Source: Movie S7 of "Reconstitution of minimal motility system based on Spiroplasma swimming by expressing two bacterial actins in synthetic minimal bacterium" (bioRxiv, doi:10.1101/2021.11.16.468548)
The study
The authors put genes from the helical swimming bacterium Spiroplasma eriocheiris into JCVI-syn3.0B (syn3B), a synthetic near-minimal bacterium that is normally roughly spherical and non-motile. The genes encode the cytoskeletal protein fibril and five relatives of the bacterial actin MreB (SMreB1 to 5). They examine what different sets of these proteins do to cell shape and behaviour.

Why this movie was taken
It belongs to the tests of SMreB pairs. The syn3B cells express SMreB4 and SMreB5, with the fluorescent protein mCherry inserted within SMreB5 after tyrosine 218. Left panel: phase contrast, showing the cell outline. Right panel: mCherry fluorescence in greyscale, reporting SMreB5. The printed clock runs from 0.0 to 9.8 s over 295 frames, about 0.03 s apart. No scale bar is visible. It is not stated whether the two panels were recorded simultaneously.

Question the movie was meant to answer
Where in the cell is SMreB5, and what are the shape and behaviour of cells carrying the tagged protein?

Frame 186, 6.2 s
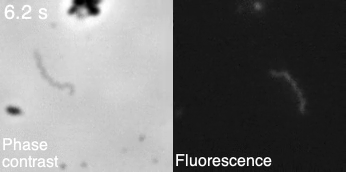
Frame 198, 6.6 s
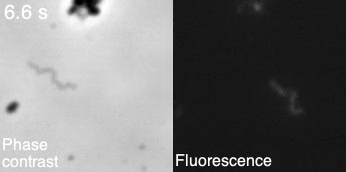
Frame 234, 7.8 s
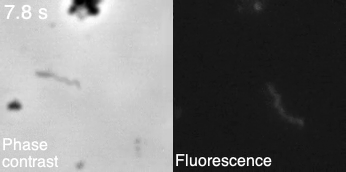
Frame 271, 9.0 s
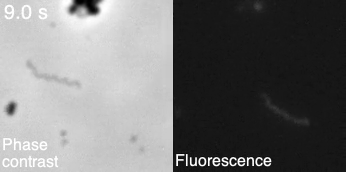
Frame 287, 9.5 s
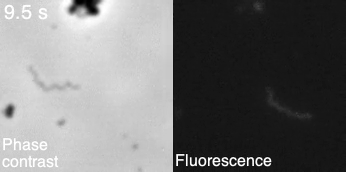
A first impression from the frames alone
A single bend crosses almost the whole cell in under half a second without fibril. In the frames, a hook at the upper end (about 7.5 to 7.6 s) is followed by a same-sense corner above mid-cell, then below mid-cell, then a lower foot by 8.0 s, roughly one and a half cell lengths per second by eye. In Spiroplasma, travelling kinks are thought to mark handedness junctions. Inference: SMreB4 and SMreB5 may be enough to propagate a conformational switch along a wall-less cell. The corner rounds into an arc part-way, so separate bends remain possible, and handedness cannot be read.

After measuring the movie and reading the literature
Bends travel along cells powered by two actins
In one minimal cell given only two Spiroplasma actin-like proteins, a sharp bend moved along most of the cell in about half a second, and one untagged cell of the same kind gave 10 such passages in 10 seconds; a later paper from the same group already describes such travelling kinks.

Two tests limit the claim. I could not read opposite handedness on the two sides of the bend (p=0.37), and cells with inactive SMreBs are not among these movies. What follows concerns movement of a bend, not its cause.

The movement is real in the pixels. In one tagged SMreB4/SMreB5 cell the thread is nearly straight at frame 226, hooks at its upper end by 228, and one corner of unchanging sense is then found at 0.42 of the cell length at 232, 0.61 at 236 and about 0.77 at 240-242. That is 1.3 cell lengths per second, or about 5 um/s if the scale matches Movie S5. The corner softens into an arc at 234, and a weaker opposite bend sits above it at 235-239.

Whether the order could be chance gives mixed answers for this cell. Its overall ordered travel exceeds shuffled bend episodes (p=0.003, and p=0.01 without this event), but linked passages do not (3 against 1.64, p=0.21), and a single four-step sequence appears in 32% of shuffles. Two more passages are visible by eye.

One untagged 5-4 cell in Movie S5 is the stronger case: 10 passages against 3.25 expected (p=0.003), median 6.9 um/s. The 5-1 and 2-1 cells were not above shuffle, nor was the linked count in this movie's phase panel. The static 4-1 cell gave none, but so did its shuffles, so it does not serve as a control. The repeat is therefore one cell in one other movie.

In Spiroplasma such a corner is the boundary between left- and right-handed helix, and that remains the likeliest reading (about 75%), mostly because later work supports it. My index works on synthetic helices, but across eight kinks it showed no excess difference, and seven of eight differences had one sign where alternation was expected. That two SMreBs are 'enough' is untested here; host factors remain possible.

The preprint says 5-4 cells are helical and swim but plots travelling handedness only for Spiroplasma and the seven-gene strain. Tanaka et al. 2026 (PMC13310577) report that moving cells of this labelled strain type typically show a kink travelling along the body, and that A22 straightens and stops them. Lartigue et al. 2022 (PMC9663586) found MreB5 alone sufficient for kink propagation in a related host.

The finding is thus confirmed, partly explained and already known. The only remainder is direction: 8 of 8 passages one way over six seconds in a single untagged cell, which is no more than a lead.

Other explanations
1) Separate bends appearing by chance in order: about 10%. For: linked count p=0.21 in this cell; one such sequence in 32% of shuffles. Against: ridge p=0.003 here, and continuous diagonal bands in the untagged cell. 2) Rotation of a fixed bent or superhelical cell: about 7%. For: an opposite-sign bend accompanies the corner, and untagged passages have both signs. Against: the main corner moves along the cell while keeping its sign, which turning a single fixed bend cannot do (inference); untagged signs follow no regular alternation. Not simulated. 3) Passive bending by flow or Brownian motion: about 6%. Against: sharp 60-90 deg corners, and order in the untagged cell. No informative immotile control: the 4-1 helix had no power. 4) Tracing or display artefact: about 2%; corner visible in raw frames. A tag-only effect is not needed, since one untagged cell shows the passages.

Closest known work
Nearest: PMC13310577 (opened; Tanaka et al. 2026, same group), syn3B with MreB4 and mCherry-MreB5: 'Typically moving cells showed kink traveling along the cell body'; Fig. 1a legend marks the kink and both hands; A22 linearizes the helix and stalls movement; FRAP shows no obvious MreB5 exchange. Same finding; its figures were not viewed and I saw no kink direction statistics in the parts read. PMC9663586 (opened; Lartigue et al. 2022): MreB5 alone gives helicity and kink propagation in Mycoplasma capricolum; kinks at 10.8 um/s with MreB1-5 plus fibril; different host and source species. PMC13310574 (opened): review stating SMreB5 with SMreB1 or 4 reconstructs kink propagation. PMC9710875 (opened): published source. PMC8432965 (opened): review of Spiroplasma kinks. Left as new: at most the direction pattern in one untagged and one tagged cell. Shaevitz 2005 and Nakane 2020 not opened.

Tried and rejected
Handedness by structure tensor: correct on synthetic helices, null on real kinks (p=0.37; with bend sign, p=0.29). Straightened montages were not decisive. Linked-track counting was null for the tagged cell in both panels (p=0.21, 0.82) and missed the 144-161 passage visible by eye. The 4-1 negative control had no power, because shuffles also gave no passages and its window differed. One-pitch stepping (stations 0.17, 0.42, 0.61, 0.77) was not tested; helix projection could mimic it. S8 was not counted because the cell is often end-on (median traced length 35 px). S1 Spiroplasma cells were not tracked.

